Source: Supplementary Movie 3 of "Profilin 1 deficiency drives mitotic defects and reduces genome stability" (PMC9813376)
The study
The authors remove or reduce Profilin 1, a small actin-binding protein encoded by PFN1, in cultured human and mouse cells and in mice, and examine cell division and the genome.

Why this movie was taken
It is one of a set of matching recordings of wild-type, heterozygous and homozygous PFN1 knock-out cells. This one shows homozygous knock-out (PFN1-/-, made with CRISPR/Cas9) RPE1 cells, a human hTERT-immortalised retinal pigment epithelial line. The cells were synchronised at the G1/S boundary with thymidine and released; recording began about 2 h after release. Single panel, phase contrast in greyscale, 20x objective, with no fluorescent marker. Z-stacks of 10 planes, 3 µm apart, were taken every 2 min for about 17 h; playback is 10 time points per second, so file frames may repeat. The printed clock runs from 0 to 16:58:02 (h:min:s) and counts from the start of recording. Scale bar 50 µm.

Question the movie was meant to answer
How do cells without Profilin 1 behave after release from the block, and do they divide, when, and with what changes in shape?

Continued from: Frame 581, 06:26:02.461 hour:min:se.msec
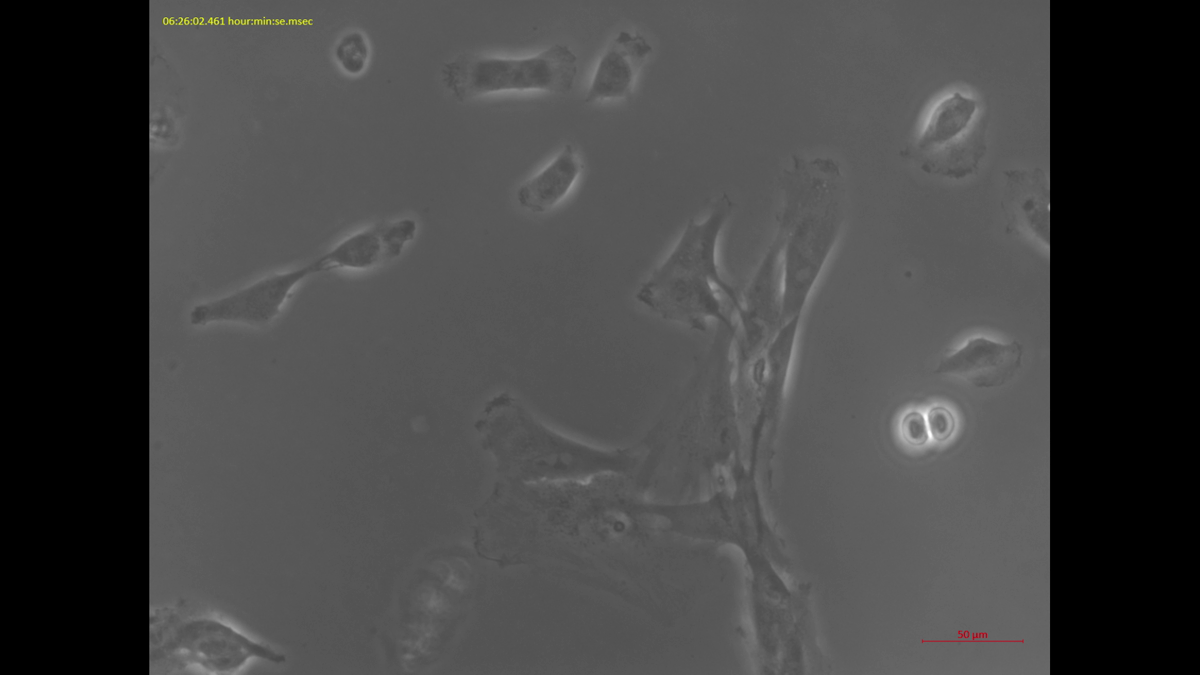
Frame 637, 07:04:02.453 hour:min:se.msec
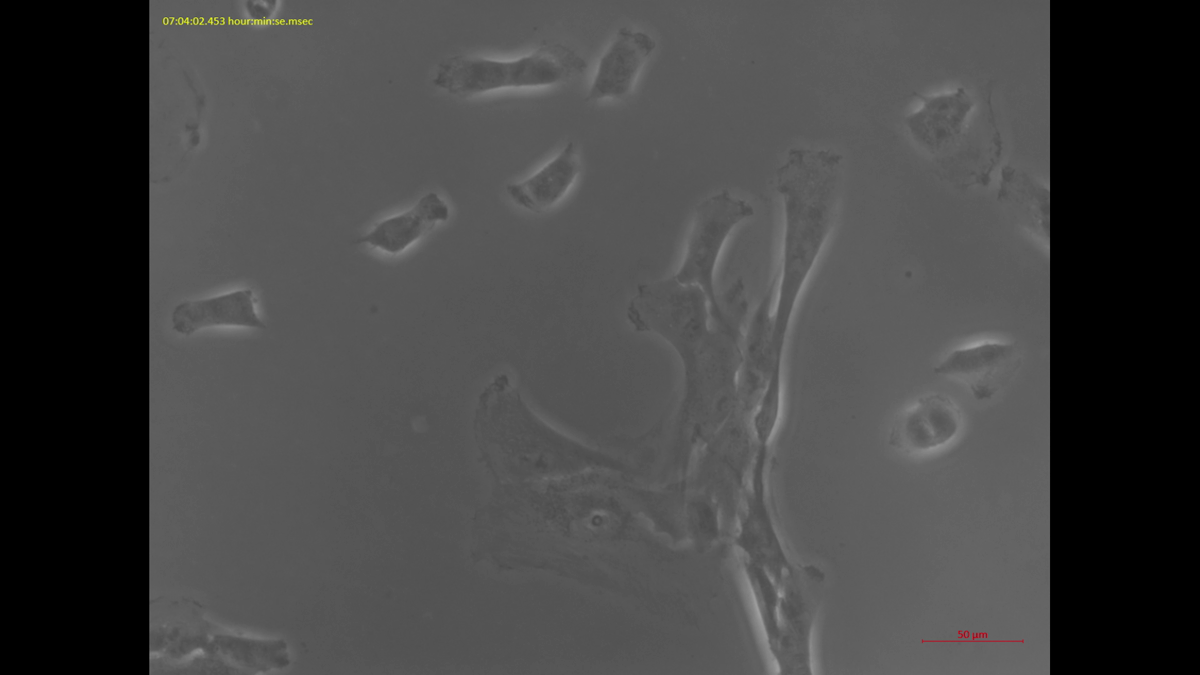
The second pair, at left, has finally come apart, so daughters lacking Profilin 1 can separate, although late. The bridge thinned to a single thread by 6:40, still held at 6:48 and was gone by 6:50, about 3 h 45 min after furrowing. Both cells then shortened as their trailing ends recoiled, and the upper one rounded up slightly before re-elongating, consistent with sudden release of tension. Whether ESCRT-dependent abscission cut the bridge or traction tore it is not visible, and calling it delayed needs the wild-type movie.

The right-hand pair, the sixth division, kept its cleft until about 6:40, then flattened into one oval by 6:52. Two dark lobes with a bright line between them favour two apposed daughters, but do not exclude a regressed furrow.

The fourth pair, the elongated body at the top, is narrowing between two lobes two and a half hours after it furrowed, while both outer ends ruffle. It behaves like two daughters crawling in opposite directions, as the second pair did. In the cluster, a bright boundary now crosses the fan-shaped cell's body, suggesting two overlapping cells there; its upper process ends in a ruffling tip, so protrusion continues.

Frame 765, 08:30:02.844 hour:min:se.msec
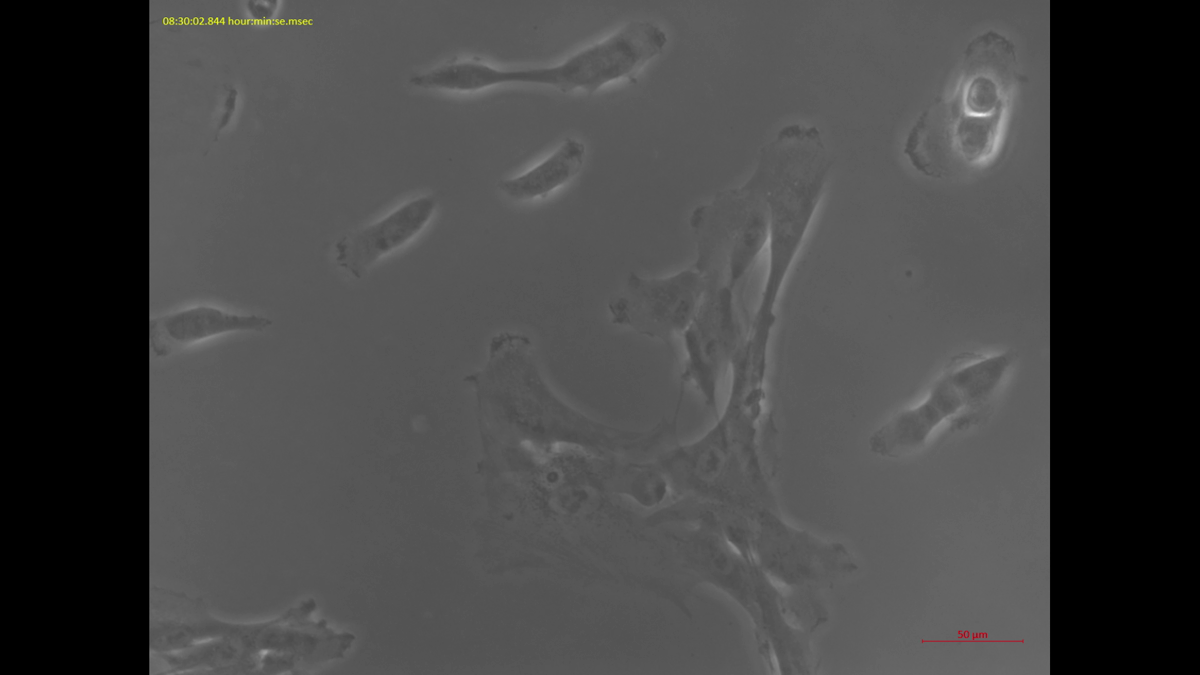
No new division is visible over these 86 minutes, but several cells lacking Profilin 1 have crawled into contact, so a joined outline here does not by itself mean failed cytokinesis. At upper right, the isolated cell spread toward a neighbour entering from the field edge and met it by about 7:32. By 8:00 two bodies lay side by side, and the neighbour's tail has since pulled in. The bright line between them is therefore probably a cell border rather than a furrow. The upper body is now round, perhaps through early mitotic rounding or contraction of a cell overlying its partner.

The fourth pair, at the top, has stretched its waist into a thin bridge that still holds four hours after furrowing, while its right daughter joined a neighbour around 8:00–8:16. That makes the current size asymmetry no evidence of unequal division. The right-hand pair likewise elongated and met the spindle cell beside it; bright borders now mark off three lobes, probably the two daughters and that spindle cell, which favours a furrow that held.

Two of the small cells at left contracted briefly, then respread without furrowing, showing that contractility and re-adhesion persist. One of them is a daughter of the second division, so its contraction is not an attempt to enter this mitosis.

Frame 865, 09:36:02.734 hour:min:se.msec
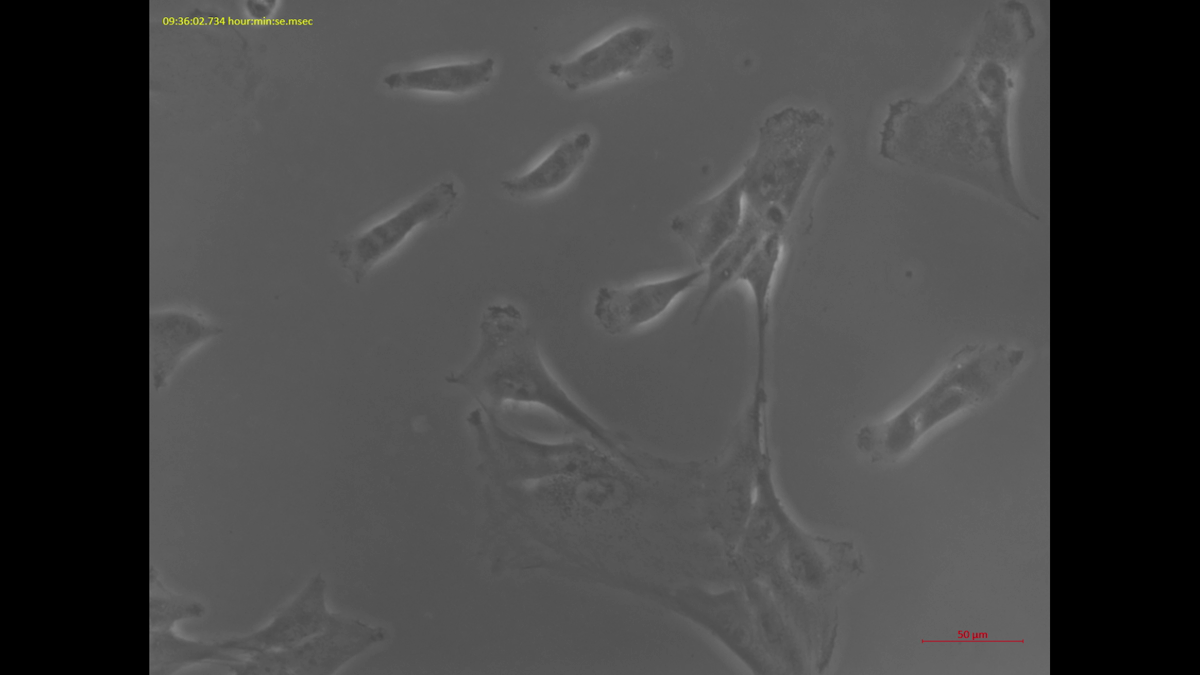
The fourth pair has separated, about five hours after it furrowed, the second late release among Profilin-lacking sisters that could be followed from cleavage. Its daughters drew their bridge down to a fine thread by 9:02–9:14; a faint strand still held at 9:28 and was gone at 9:30, and the facing ends have retracted. The waist took nearly two and a half hours from first clear narrowing to release, so traction from ruffling ends outlasted the connection, as in the left-hand pair. The two daughters had been pulling as independent units for hours, which argues against a single binucleate cell, but phase contrast cannot tell a late abscission from a bridge torn by traction.

The round body at upper right stayed round past 9:00, longer than earlier cells took from rounding to furrowing, then settled without cleaving. It kept thin lamella around it, which favours local contraction or overlap over mitosis; mitotic exit without cleavage is less likely but not excluded.

The central cells crawled apart from the lower group, leaving one taut, roughly 80 µm strand. The right-hand pair remains in compact contact with the spindle cell, and no new furrow appeared.

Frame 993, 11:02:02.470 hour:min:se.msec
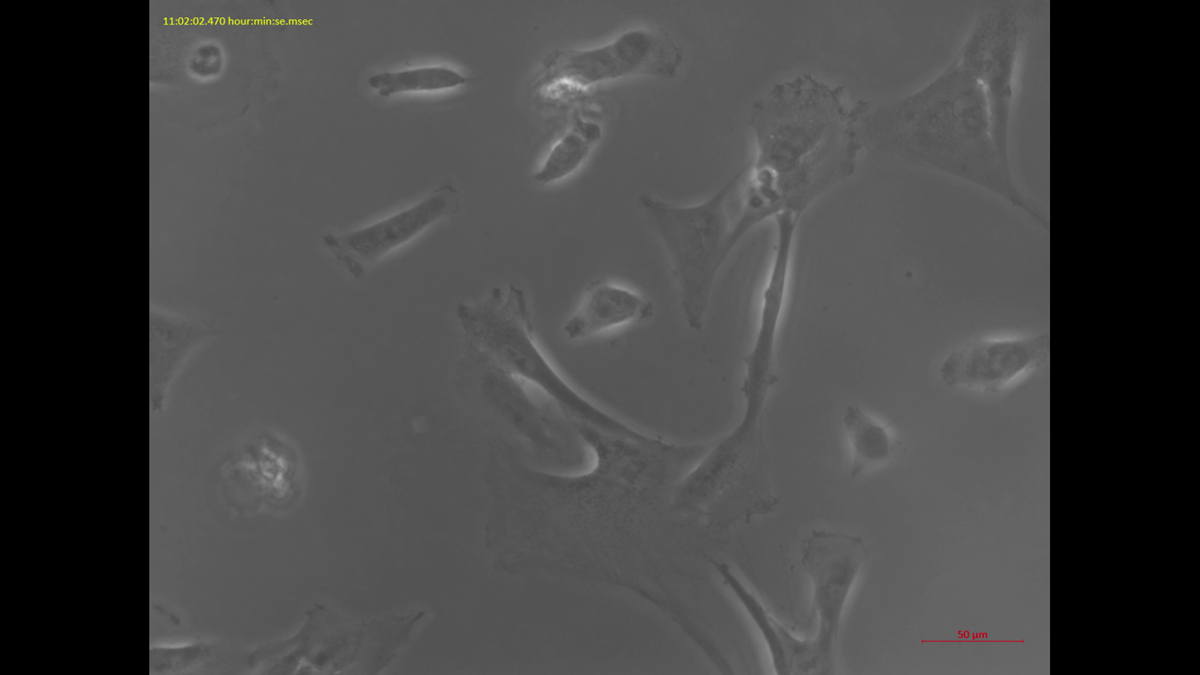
Daughters of another followed division have probably separated: the compact contact at right, holding the right-hand pair and the spindle cell that joined it. It narrowed at the waist by 9:50, held a slender bridge at 10:04 and a taut thread at 10:18, and had parted by about 10:22. The end lobe that broke away is probably one daughter of the 6:26 cleavage, since it kept its border with the next lobe before the waist formed; release then came about four hours after furrowing, close to the other late separations. The overlap of three cells leaves some doubt. The other body is larger because it holds two cells, with a bright border between them, so the size difference is no sign of unequal partition. The smaller body stays compact while the larger has respread.

The cell tethered to the central cluster released its tail by 10:18 and recoiled into a ruffling, rounded form, then began elongating without furrowing, favouring contraction over mitosis.

The long strand is better read now as an extended cell process: it has thickened, probably as cytoplasm moved in, and its lower end spreads with a ruffled edge. The fan-shaped cell has broadened and met the upper-right group. No new division is visible.

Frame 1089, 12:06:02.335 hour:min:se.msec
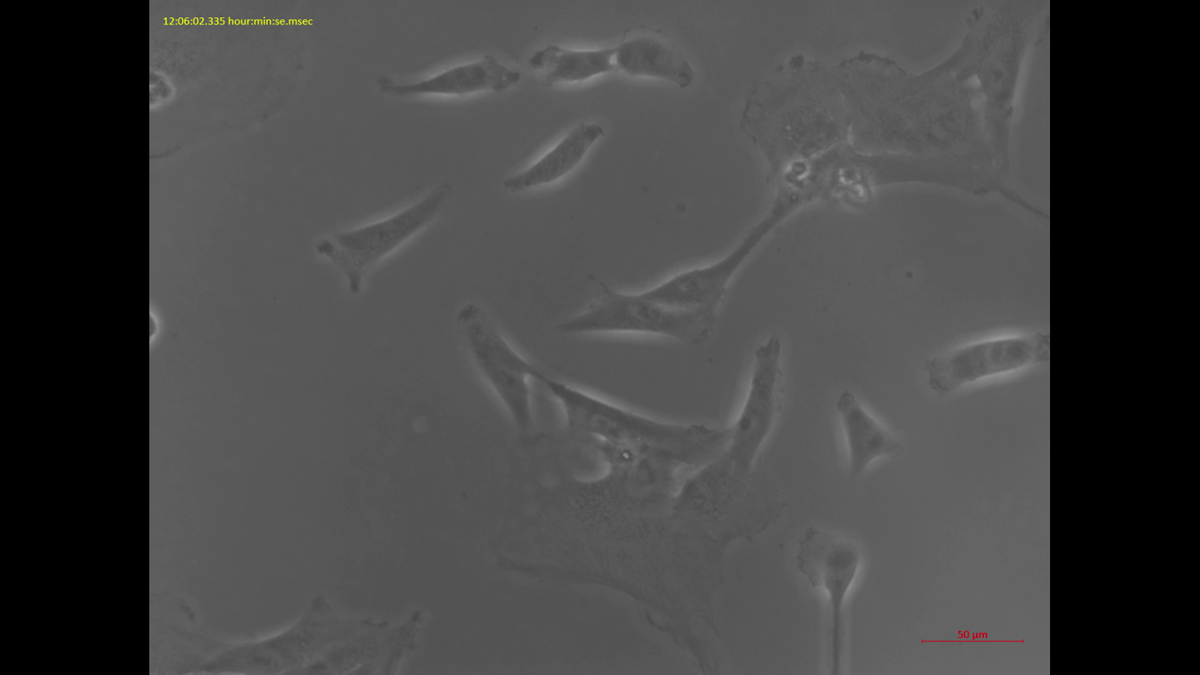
The Profilin-lacking cells spent this hour migrating and rearranging contacts, and no new mitotic rounding or furrow is visible. The long process joining the lower group to the fan-shaped cell first lost its thickness, as cytoplasm probably drained back into its cell body. It was a thread at 11:34, had let go by 11:44 and recoiled to a short, blunt process. This slow thinning and fast release resembles the late separations, yet here it is an interphase process, so such threads are not specific to cytokinesis.

The triangular cell crawled away from the fan-shaped cell, stretching their connection without breaking it. It met the small cell by 11:44 and they now lie side by side, each with a nucleus. At the top, the two-lobed body has narrowed to a bright waist; it is probably a daughter of the fourth division and the neighbour it met after 8:00, so this is a cell–cell contact under strain rather than a dividing pair. The lower-right cell trails a long, straight tail behind a ruffled lamella, showing front protrusion outpacing rear detachment.

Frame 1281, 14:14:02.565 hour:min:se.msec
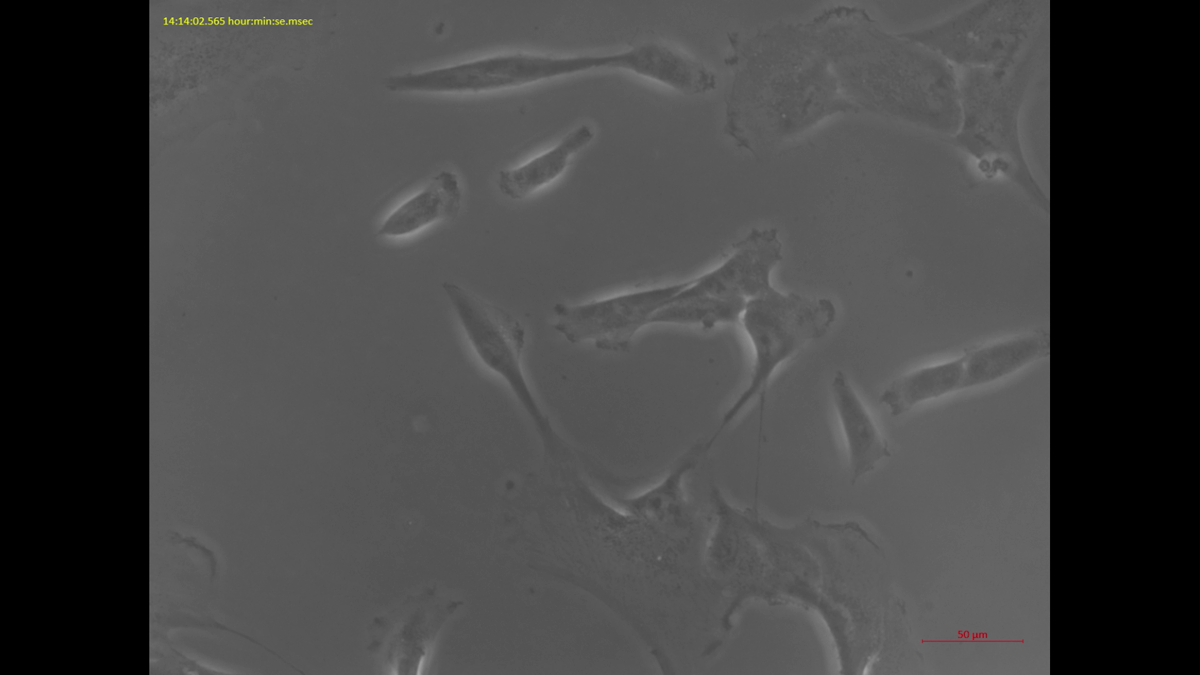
The Profilin-lacking cells are still migrating and exchanging contacts, with no clear new division. The process joining the central pair to the fan-shaped group thinned by 12:26 and had parted by 12:48, another slow-thinning interphase connection with no division seen.

A spindle cell from the lower group then extended a ruffled front, met that pair around 12:48 and spread beside it by 13:10, its concave edge probably under tension between anchored ends. By 14:14 its rear is a narrow tail, with a fine strand nearby still reaching the lower group. Protrusion therefore outpaces rear release without Profilin 1.

At the top, the left-hand cell met the two-lobed body by 12:48, so the long joined profile includes re-formed contacts; its waist persists. The right-hand body now shows a notch between two lobes. It has held two bordered cells since it broke from its third partner, probably a daughter of the 6:26 division and the spindle cell it met, so these are apposed cells rather than an unfinished division. Two small left-hand cells contracted by 12:26 and respread without an observed furrow, favouring transient contractility over mitosis.

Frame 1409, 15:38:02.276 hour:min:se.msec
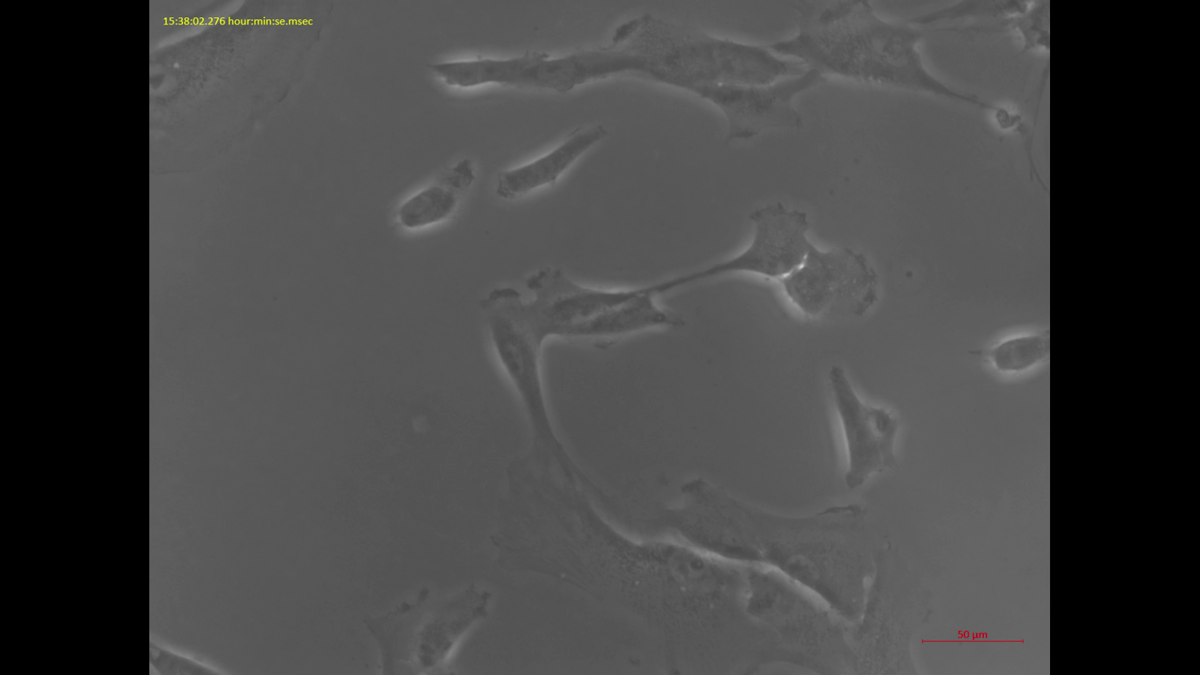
The Profilin-lacking cells again resolved a joined profile, this time the notched right-hand body. Its waist was pinched by 14:28, became a slender bridge by 15:10 and a thread by 15:18; by 15:24 both halves had recoiled, with only a faint trace between them. One is now a compact oval with short, fine spikes, probably retraction fibres, and the other has pulled against or over the neighbouring small cell, which itself broke from this group earlier. The joined body was probably a daughter of the 6:26 division and the spindle cell that met it, so this is better read as a strained contact than as delayed abscission. It still thinned to a thread and snapped as the late sister bridges did, and took about an hour.

The spindle cell that left the lower group released its tail by 14:28, contracted, then respread behind a ruffled front. With one partner it crawled away from the other, drawing that partner's rear into a long tail by 15:38.

At the top, the two-lobed body met the upper-right group by 14:42, hiding whether its lobes separated. A small left-hand cell has compacted, probably by tail retraction. No new furrow is visible.

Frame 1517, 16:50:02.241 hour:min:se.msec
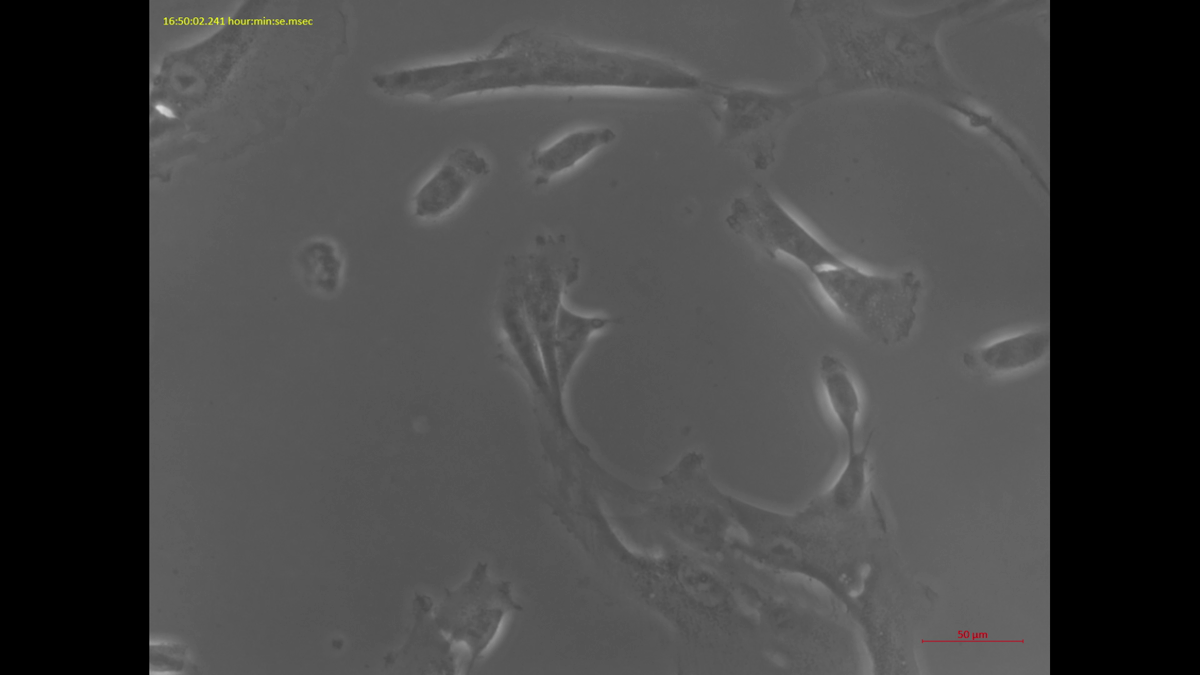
The Profilin-lacking cells end much of the recording still crawling and pulling connections thin, with no clear mitotic rounding or furrow. The long tail reaching the central cells thinned by 15:50 and had let go and recoiled by 16:02. Its cell kept its bright border with its partner, and the two then ruffled at opposite ends, narrowing their contact; traction is probably drawing them apart.

At right, the small cell and the half-body that pulled onto it at 15:24–15:38 lined up as one smooth, elongated profile by 16:02. Its lower end met the lower group, and it is now two unequal lobes on a fine bridge. These are probably two cells that met only an hour before, so a bridge like this can form between cells that were already apart. The upper-left small cell drew out a tail and withdrew it by 16:50. The small body that appeared beyond the tail by 16:38 could have drifted in or been shed.

Six cleavages were seen, all by about 6:26. The later absence is suggestive, but in so small a field cannot show arrest without the wild-type recording.

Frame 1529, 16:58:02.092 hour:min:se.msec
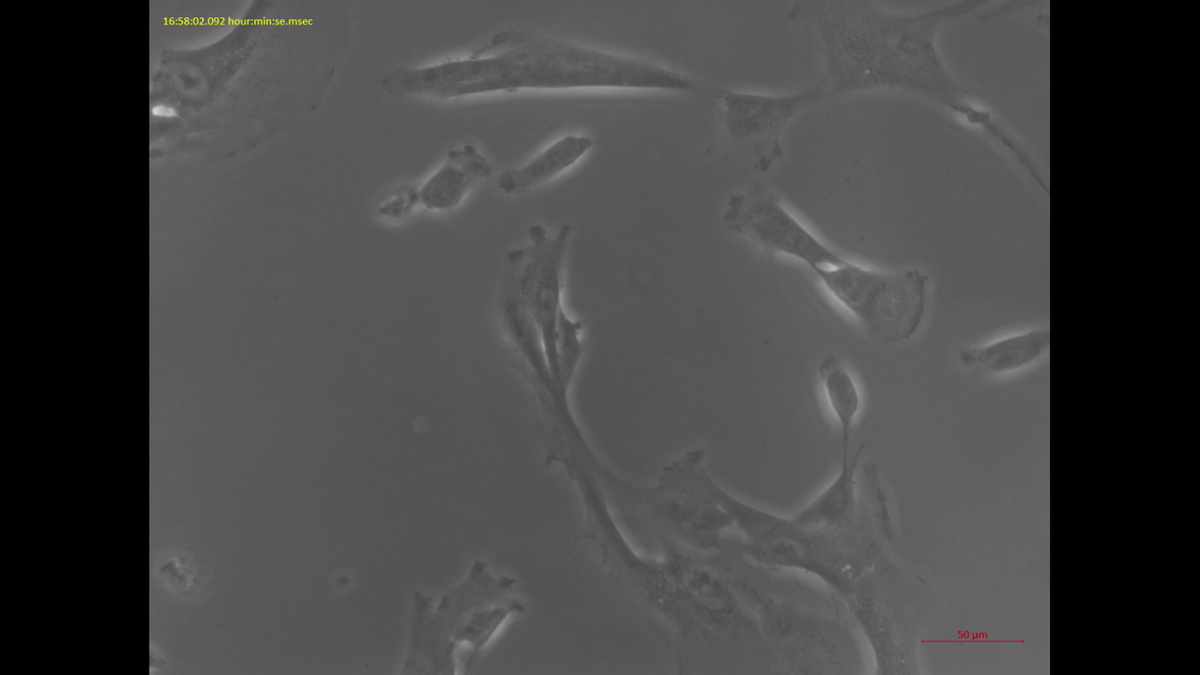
The recording closes with the Profilin-lacking cells still in interphase and still crawling, with no new mitotic rounding or furrow. The two-lobed body at right has drawn its connection from a slender bridge to a fine thread, while its lower lobe flattens into the lower group and its upper lobe stays compact. Traction is probably stretching a contact between the two cells that met here about an hour and a half ago, but the thread still holds, so the outcome remains unknown.

In the central pair, the side process of the triangular cell had shortened clearly by 16:54 and is now pulled in against its neighbour, as expected when a tip adhesion releases under contractile tension. One upper-left small cell pushed out its near end and drew in the other, so protrusion and retraction still cooperate.

The small body travelled about 25 µm in one two-minute interval, turning before it met the other small cell. It is therefore loose, not crawling or mitotic, and its contact is no evidence of division.

